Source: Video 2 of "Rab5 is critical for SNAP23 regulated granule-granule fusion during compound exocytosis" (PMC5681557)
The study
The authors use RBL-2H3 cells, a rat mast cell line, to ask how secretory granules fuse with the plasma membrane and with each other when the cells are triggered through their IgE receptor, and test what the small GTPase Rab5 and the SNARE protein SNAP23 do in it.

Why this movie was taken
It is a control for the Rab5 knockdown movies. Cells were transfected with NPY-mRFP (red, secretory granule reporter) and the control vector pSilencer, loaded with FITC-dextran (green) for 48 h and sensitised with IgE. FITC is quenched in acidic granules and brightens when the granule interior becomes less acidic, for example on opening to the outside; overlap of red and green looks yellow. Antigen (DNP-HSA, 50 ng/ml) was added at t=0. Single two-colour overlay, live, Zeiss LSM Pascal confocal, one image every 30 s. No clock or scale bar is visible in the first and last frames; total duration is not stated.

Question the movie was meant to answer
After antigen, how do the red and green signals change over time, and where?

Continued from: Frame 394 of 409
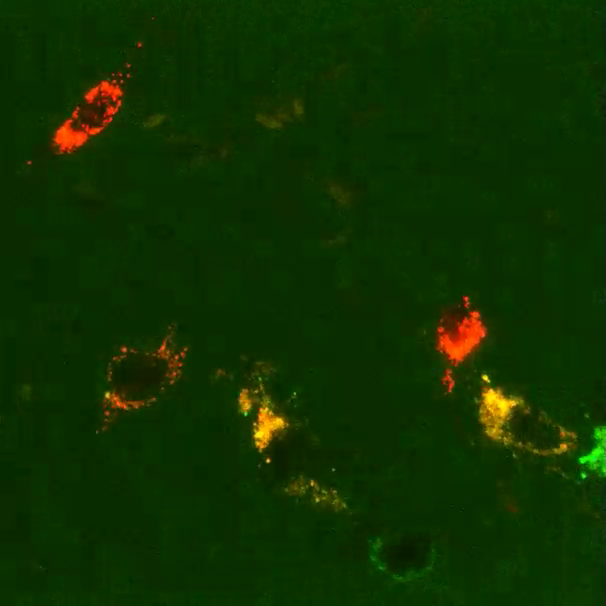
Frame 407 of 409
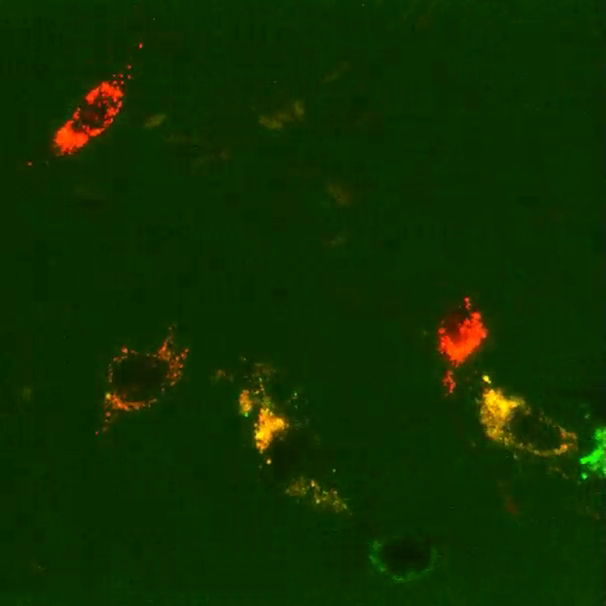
The responding granules end the movie, about 51 min after antigen, much as they have been since the plateau, neutralised and still holding cargo. In the first responder and the central mixed cell, FITC and NPY-mRFP stay closely matched through the packed clusters, with no further step of opening, reacidification or release. The first responder's pole looks slightly more granular, which weakens the case that its earlier confluent look meant granules had merged.

A few faint FITC puncta become clearer beside the FITC-rich neighbour and at the central cell's margin. They carry little NPY-mRFP and could be dextran compartments in thin cell edges, but the image sharpens elsewhere too, so new neutralisation is not established. The faint outermost granule in the spindle-shaped cell's process fades, more likely leaving the focal plane than releasing cargo.

The spindle-shaped and rounded cells keep their NPY-mRFP stores and only a small part of their FITC gains. Overall, this control shows a late loss of granule acidity, strong and lasting in some cells and weaker and partly transient in others, while most cargo is retained. That fits antigen-triggered fusion through persistent, cargo-restricting pores, but the reporters do not prove fusion or distinguish compound from single-granule exocytosis.

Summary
RBL-2H3 mast cells store mediators in acidic granules. Antigen crosslinking of IgE-bound FcεRI is known to drive SNARE-mediated granule fusion, which neutralises the lumen and unquenches FITC-dextran. The file holds each image for four frames, so its 103 images at 30 s cover about 51 min. Through frame 210 (26 min) the granules moved locally and kept NPY-mRFP, without a lasting FITC rise. The medium then began to brighten. The first granule flared at 32 min (frame 254) at the packed pole of the first responder, together with the FITC-rich neighbour. The central mixed cell and its lower neighbour followed at 33.5 min (266), the rounded cell at 34 min (270), the ring-shaped cell at 35 min (278), and the untransfected and spindle-shaped cells by 36 min (286). Gains peaked around 36–39 min. The strong responders then stayed on a plateau with both reporters overlapping, while weaker gains partly receded. No cell visibly emptied its NPY-mRFP store.

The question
FITC rises after about half an hour, in puncta within NPY-mRFP granule clusters, and spreads through every cell in view within about 4 min. It is strongest in the first responder, the central mixed cell and the FITC-rich neighbour, and weak and partly transient in the rounded, ring-shaped and spindle-shaped cells. NPY-mRFP does not fall; it rises in the responders, by about a third in the first responder and the central cell.

A delay of 32 min is long but within reach of other RBL data: NPY-mRFP release was detectable at 15 min and greatest at 45 min (PMC9497870). In the paper's other control movie, a cell already flared at about 3 min. Neutralisation fits antigen-triggered fusion, but neither fusion nor its compound form is shown. A Rab5-knockdown cell filmed the same way also gained FITC, near 51 min, so one movie of each kind cannot show what Rab5 does.

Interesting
First, the medium's FITC rises about 6 min before the first granule flares, is higher on the FITC-rich neighbour's side, and evens out by 38 min (278 against 302). Probable nuclei gain less, so a detector change does not explain it. The cells respond roughly in the same direction. Perhaps cells outside the view secreted first and passed on a signal such as ATP, or antigen mixed slowly. A wider field, with and without perfusion or apyrase, would separate these.

Second, the responding granules keep NPY-mRFP long after FITC rises. In other secretory cells the related tag mCherry, which barely senses pH, is lost suddenly from a granule at release (PMC4474633). Here pores may stay narrow, cargo may bind the matrix, or granules may neutralise without fusing. Brief external acidification should re-quench FITC only in open granules, and external dyes of different sizes would gauge the pores.

Third, the size of the FITC response broadly follows the FITC each cell had at the start, more than its NPY-mRFP: the dim ring-shaped cell responds about as weakly as the bright spindle-shaped one. Dextran loading may therefore set the apparent response. I am only moderately confident, with so few cells. Adding ammonium chloride at the end would reveal the total load, and annexin V binding would report exocytosis independently.

